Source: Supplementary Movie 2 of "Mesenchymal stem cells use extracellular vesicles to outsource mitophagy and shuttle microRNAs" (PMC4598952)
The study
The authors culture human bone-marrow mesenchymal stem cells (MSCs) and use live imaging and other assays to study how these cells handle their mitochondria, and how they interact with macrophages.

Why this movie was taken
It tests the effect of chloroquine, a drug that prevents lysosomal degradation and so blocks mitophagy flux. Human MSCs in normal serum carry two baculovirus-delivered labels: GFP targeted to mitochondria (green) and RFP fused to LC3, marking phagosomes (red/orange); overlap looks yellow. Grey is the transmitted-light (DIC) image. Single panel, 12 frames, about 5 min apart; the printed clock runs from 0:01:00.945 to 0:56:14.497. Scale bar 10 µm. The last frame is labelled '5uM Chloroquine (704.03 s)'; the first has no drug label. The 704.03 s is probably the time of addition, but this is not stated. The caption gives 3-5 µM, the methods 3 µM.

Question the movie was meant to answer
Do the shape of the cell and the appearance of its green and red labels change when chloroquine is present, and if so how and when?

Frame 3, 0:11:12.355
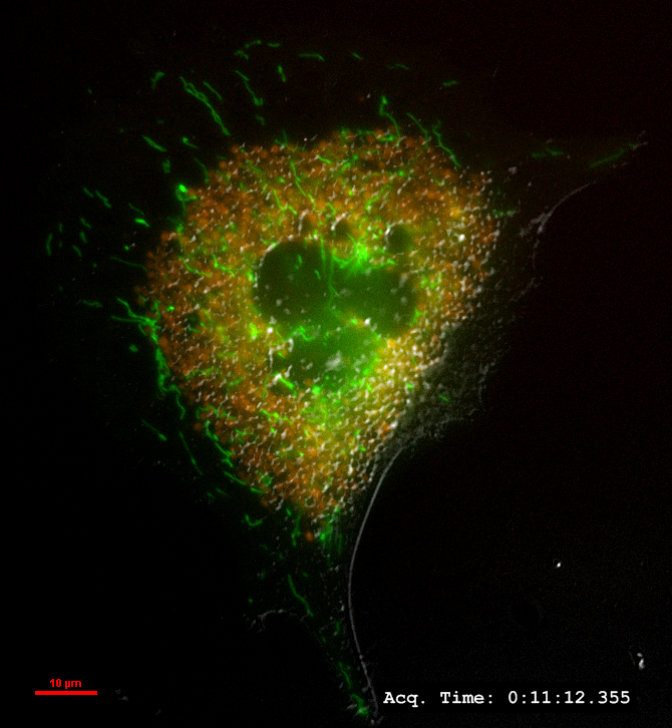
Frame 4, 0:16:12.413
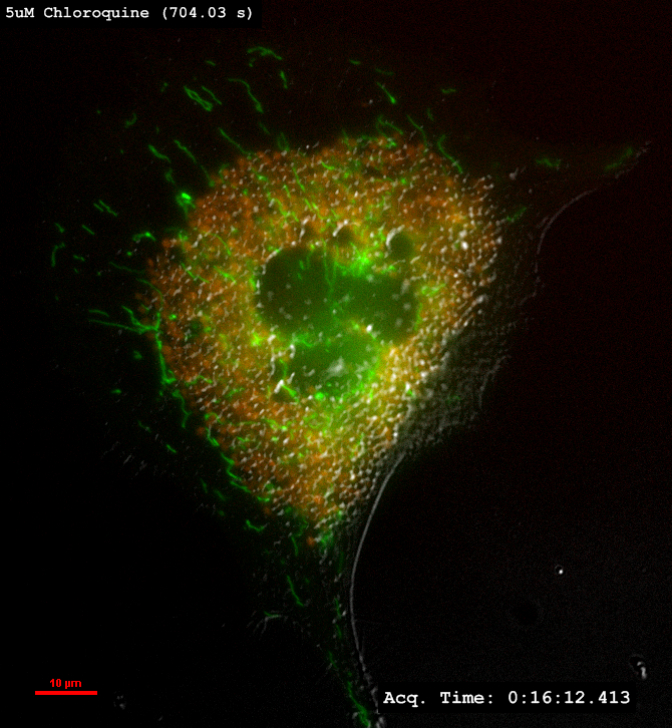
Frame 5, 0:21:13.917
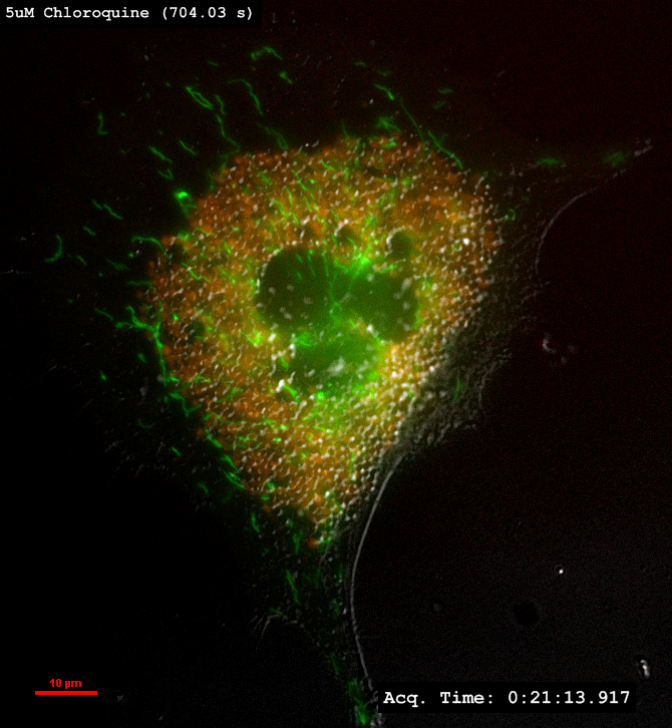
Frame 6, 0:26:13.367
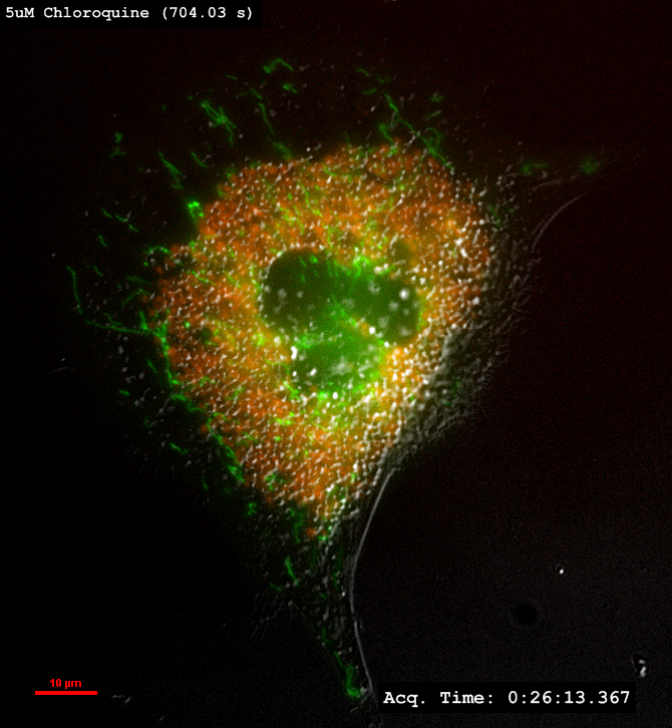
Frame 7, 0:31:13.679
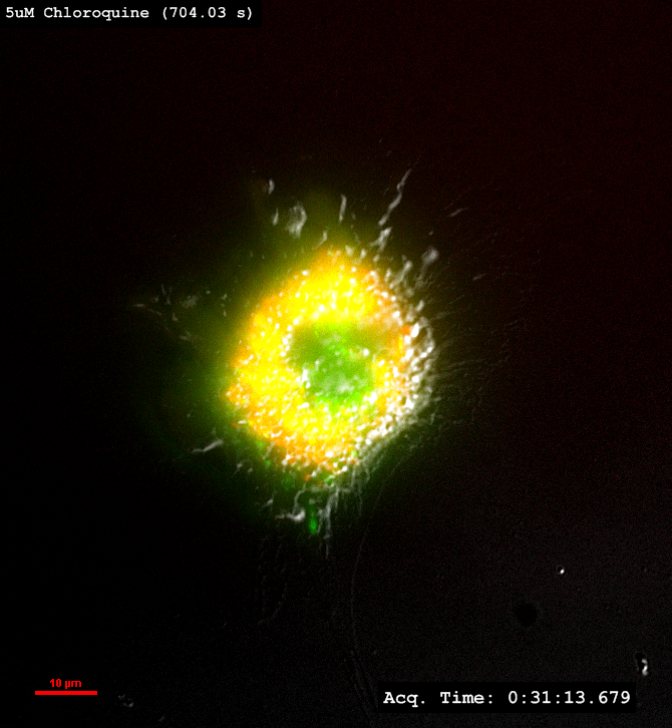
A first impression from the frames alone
RFP-LC3 gains on mitochondrial GFP just before collapse, without larger or more numerous LC3 bodies. Seen: the LC3-rich rim becomes more RFP-dominated while the cell is still spread. Earlier measurement in the notes gives a rise of about a fifth in summed RFP at frame 6, with no rise in GFP; frame 5 already looks slightly shifted in the contact sheet. Known: if chloroquine de-acidified lysosomes holding GFP-tagged mitochondria, GFP should recover relative to acid-tolerant RFP, which is the opposite direction. Inference: the shift could come from LC3 joining existing lysosomal membranes (no new bodies needed), from slight GFP dimming by acidification of matrix or cytosol, or from focus, lamp output or RFP background.

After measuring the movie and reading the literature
One-frame red LC3 jump as cell contracts
In one stem cell, in one frame taken about 14 minutes after the labelled chloroquine time, the red LC3 label looks about a fifth brighter while the green mitochondria do not, but the cell is already contracting in that frame and there is no control, so it cannot be told apart from an effect of changing shape on the image.

This is one frame of one cell, with no vehicle control and no z-stack, so the cause cannot be settled here. The first reader saw the LC3-rich cytoplasm turn redder in the two frames before collapse. One of the two holds. With background removed, RFP-LC3 is flat within 2% over the first five frames, across the drug label. The redness seen by frame 5 is a haze over empty field that more than triples and begins before the drug. At frame 6 there is a true step: RFP rises by about a fifth and mitochondrial GFP by about 2%; 241 of 307 tiles gain more than 10% RFP, against at most 11 in any earlier interval. It lies in the cytoplasm generally, not mainly the rim.

Frame 6 is also the first frame in which the cell visibly changes. The granule field shrinks by about 6%, peripheral mitochondria lose signal while debris on the glass stays sharp, and bodies over the nucleus brighten. By frame 7 the cell is a ball. I read frame 6 as the start of contraction. In swept-field confocal images thickening can bring more LC3 granules into the collected volume while flat mitochondria leave it. That is inferred. The evidence against it is that shrinkage alone should raise both labels by about 6%, yet core cytoplasmic GFP rises 3% and RFP 28%.

A brief red exposure change would fit the nearly proportional gain. It fits the nucleus poorly: nuclear RFP rises only 8%, and its ratio to cytoplasm, steady for five frames, drops. Real brightening of RFP-LC3, for instance from loss of lysosomal acidity, would fit that pattern and is a serious rival; two flat frames after the drug label, and a weaker red/green ratio in later frames, count against it. LC3 moving onto existing membranes may contribute, but alone should not raise the total. GFP dimming is excluded, because cell GFP does not fall.

'Without larger or more numerous LC3 bodies' is only half tested: counts rise from 365 to 389 or from 388 to 433 depending on threshold, and size was not measured.

The paper uses the movie to show apoptosis; neither the text passages, Figure 2 nor the supplement gives label intensities under chloroquine. That chloroquine drives LC3 lipidation on endolysosomes is known. The finding is best filed as a probable effect of changing shape on the image.

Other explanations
1. Real brightening of RFP-LC3, such as partial dequenching of acid-quenched RFP or its retention (about 33%). For: the gain is RFP-selective, cytoplasmic and small over the nucleus, follows the drug label, and mRFP is quoted with pKa 4.5. Against: frames 4 and 5, after the label, are flat; it is one step in the first contracting frame; R/G in frame 12 is lower than in frame 6 at each background. The RFP variant is not stated in the passages read.

2. One-frame red lamp, exposure or display gain (about 12%). For: tile regression slope 1.23, intercept near 0, and later frames do not clearly keep the excess. Against: a uniform gain predicts nuclear RFP near 30, seen 26.5, with nucleus/cytoplasm falling outside its earlier range; background pixel noise is unchanged, 5.17 to 5.04, which speaks against display gain. The near-flat background does NOT exclude a lamp change: the haze grew more than threefold without altering cell RFP, and shows no consistent dust shadow, so it may not be lamp-excited.

3. LC3 joining existing membranes without new signal (about 5% as whole cause). For: the nucleus/cytoplasm RFP ratio falls. Against: redistribution should not raise the total, yet mean x area rises about 18%, and absolute nuclear RFP does not fall. It could contribute.

4. GFP dimming by acidification (<2%): cell GFP does not drop at frame 6.

5. Red haze: explains frame 5, not the +14 counts in frame 6.

6. Bleaching: GFP falls about 1% per frame and RFP is flat; no step.

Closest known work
Nearest opened: PMC5813257 (passages): states that chloroquine and other lysosomotropic drugs induce LC3 lipidation on single endolysosomal membranes, citing Florey 2015 and Jacquin 2017. Same: drug, LC3. Differs: recruitment rather than a whole-cell intensity step, no coincidence with cell contraction. Jacquin 2017 (PMC5446083) was not available.
PMC7957661 (passages): higher LC3 staining in chloroquine-treated endothelial cells, larger LC3 structures at 10 and 30 uM. Differs: fixed staining, another cell type, non-toxic at 1-30 uM.
PMC4207750 (passages): tandem LC3 reporter, more double-positive vacuoles after 4 h chloroquine; mRFP pKa 4.5 quoted. Differs: both labels on LC3, starvation, hours.
PMC9082624 (passage): chloroquine used as a proton trap in work on V-ATPase and single-membrane LC3.
PMC9604538, PMC11361636, PMC8567314: abstracts only.
Left as new, if real: only the timing of a sudden RFP-LC3 gain over mitochondrial GFP in the first contracting frame. It was not found in six title/abstract searches.

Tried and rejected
Background alone (accepted for frame 5, rejected for frame 6). DIC bleed-through (gain persists in B<=1 pixels). Saturation (negligible until frame 7). Drift of about 6 px between frames 3 and 4 leaves RFP unchanged. Stage refocus: glass debris unchanged; blur does not move the interior mean. Uniform red gain: disfavoured by the nuclear test, not excluded. Dust-shadow test of the haze: weak and noisy, no consistent shadow. Movies 1 and 3 as controls: unusable. Late-frame R/G: limited by saturation and uneven haze.

